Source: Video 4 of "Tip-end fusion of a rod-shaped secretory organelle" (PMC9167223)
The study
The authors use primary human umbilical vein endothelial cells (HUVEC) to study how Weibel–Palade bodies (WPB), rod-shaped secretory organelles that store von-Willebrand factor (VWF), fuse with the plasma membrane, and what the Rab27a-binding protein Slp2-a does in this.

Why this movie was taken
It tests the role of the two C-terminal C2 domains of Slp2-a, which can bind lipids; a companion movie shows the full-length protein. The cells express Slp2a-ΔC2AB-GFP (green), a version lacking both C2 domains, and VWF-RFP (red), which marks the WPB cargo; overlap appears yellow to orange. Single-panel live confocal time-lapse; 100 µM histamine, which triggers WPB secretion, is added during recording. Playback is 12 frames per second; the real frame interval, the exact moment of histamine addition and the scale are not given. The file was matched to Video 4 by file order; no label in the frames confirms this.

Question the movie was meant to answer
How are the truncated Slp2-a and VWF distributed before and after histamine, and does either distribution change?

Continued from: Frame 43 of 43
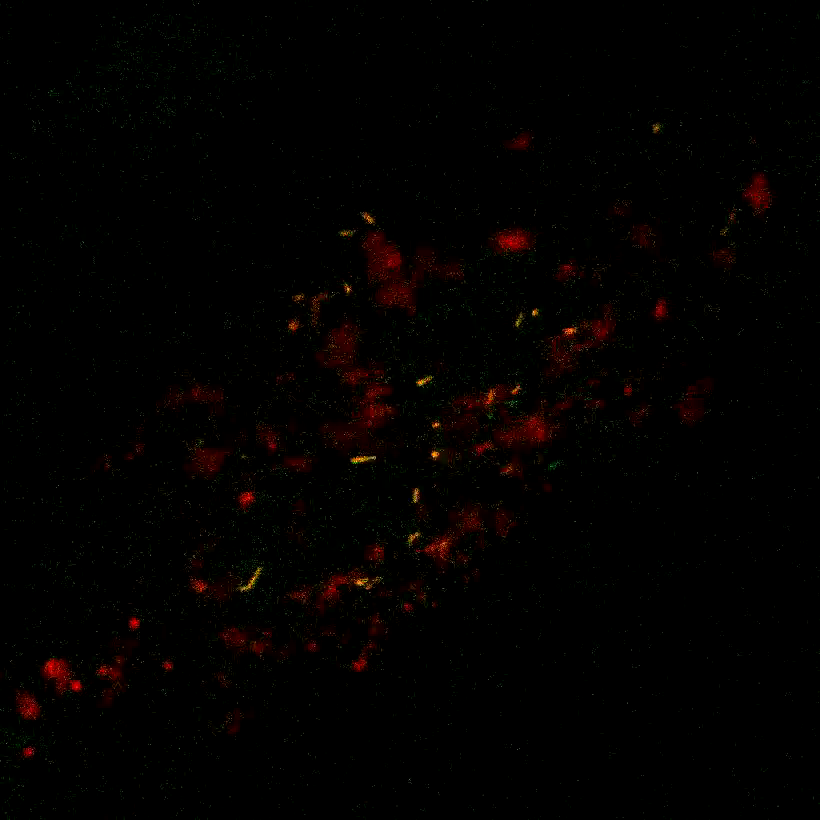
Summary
Endothelial cells store VWF as ordered tubules in rod-shaped Weibel–Palade bodies. From other work, histamine raises calcium and drives these organelles to fuse, letting VWF unpack outside. The real interval is unknown and many frames repeat the one before (25 distinct images), so times are frame numbers only. In frames 1–6, double-labelled rods turn and shift while Slp2a-ΔC2AB stays on them. Secretion first looks plausible at frame 7 and is convincing by frame 9, when an isolated peripheral rod becomes an oval VWF patch without GFP. Organelles carrying Slp2a-ΔC2AB fall from about 150 (frames 1–6) to about 110 by frame 9 and 60 by frame 18, then hold near 55 to frame 28 and drift down to about 30 by frame 38. Individual rods round up or give way to patches while neighbours stay intact. Several patches hold position, probably because released VWF remains attached near its exit site. By frame 43, VWF lies mainly in patches and round bodies, with few rods left. Dimming and focal drift mean that rod loss alone cannot count fusions.

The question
Before clear secretion (frames 1 and 6), VWF and Slp2a-ΔC2AB share most rods; round VWF-rich bodies carry little GFP. Afterwards, VWF distribution changes strongly, from rods to spheres and patches (frames 9, 14, 18, 30 and 43). Slp2a-ΔC2AB disappears at many release sites but still covers surviving rods end to end (about 0.9–1.0 of VWF length from frame 1 to frame 40), with no visible plasma-membrane outline. The companion full-length movie differs: GFP also fills the cell out to a sharp edge and a cell border before any clear response, and later shrinks on the rods to compact spots, often at one end (about 1.0 of VWF length early, 0.5–0.85 later). The C2 domains are therefore not required to reach WPBs, but probably are for the membrane pool and the gathering into spots. Release proceeds without them on the tagged protein; whether they aid fusion needs more cells, secretion counts and endogenous Slp2-a controls. The two movies also differ in cell and brightness.

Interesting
First, two rods become spheres that keep Slp2a-ΔC2AB (frame 30), and one later travels. They may have opened briefly and resealed, as transiently fused WPBs do (PMC4169479), or swollen without fusing. A companion close-up of full-length Slp2-a shows a rod collapsing into a double-labelled sphere too, so the C2 domains are not what decides this. Confidence is moderate that they collapsed, low that they resealed. A pH-sensitive luminal reporter with an extracellular dye, imaged by TIRF, would tell.

Second, late survivors are richer in GFP relative to VWF (median ratio 0.44 in frames 1–13, 0.60 by frame 38), and several lie near or over the nuclei (frame 43). Cells may spend WPBs with less Slp2a-ΔC2AB first, or draw some survivors inward. Unequal bleaching and focal drift could mimic this, so confidence is low. Ratio measurements in unstimulated controls, three-dimensional tracking and dynein inhibition would test it.

Third, a neighbouring oval area, probably a nucleus, shows diffuse GFP-channel signal about as bright as that over this cell's nuclei, without clear double-labelled WPBs, and both brighten slightly together in frames 1–11. The haze therefore does not report Slp2a-ΔC2AB leaving fused WPBs; autofluorescence is possible, as is a weakly expressing neighbour. Confidence is moderate. Untransfected cells and photobleaching recovery would decide.

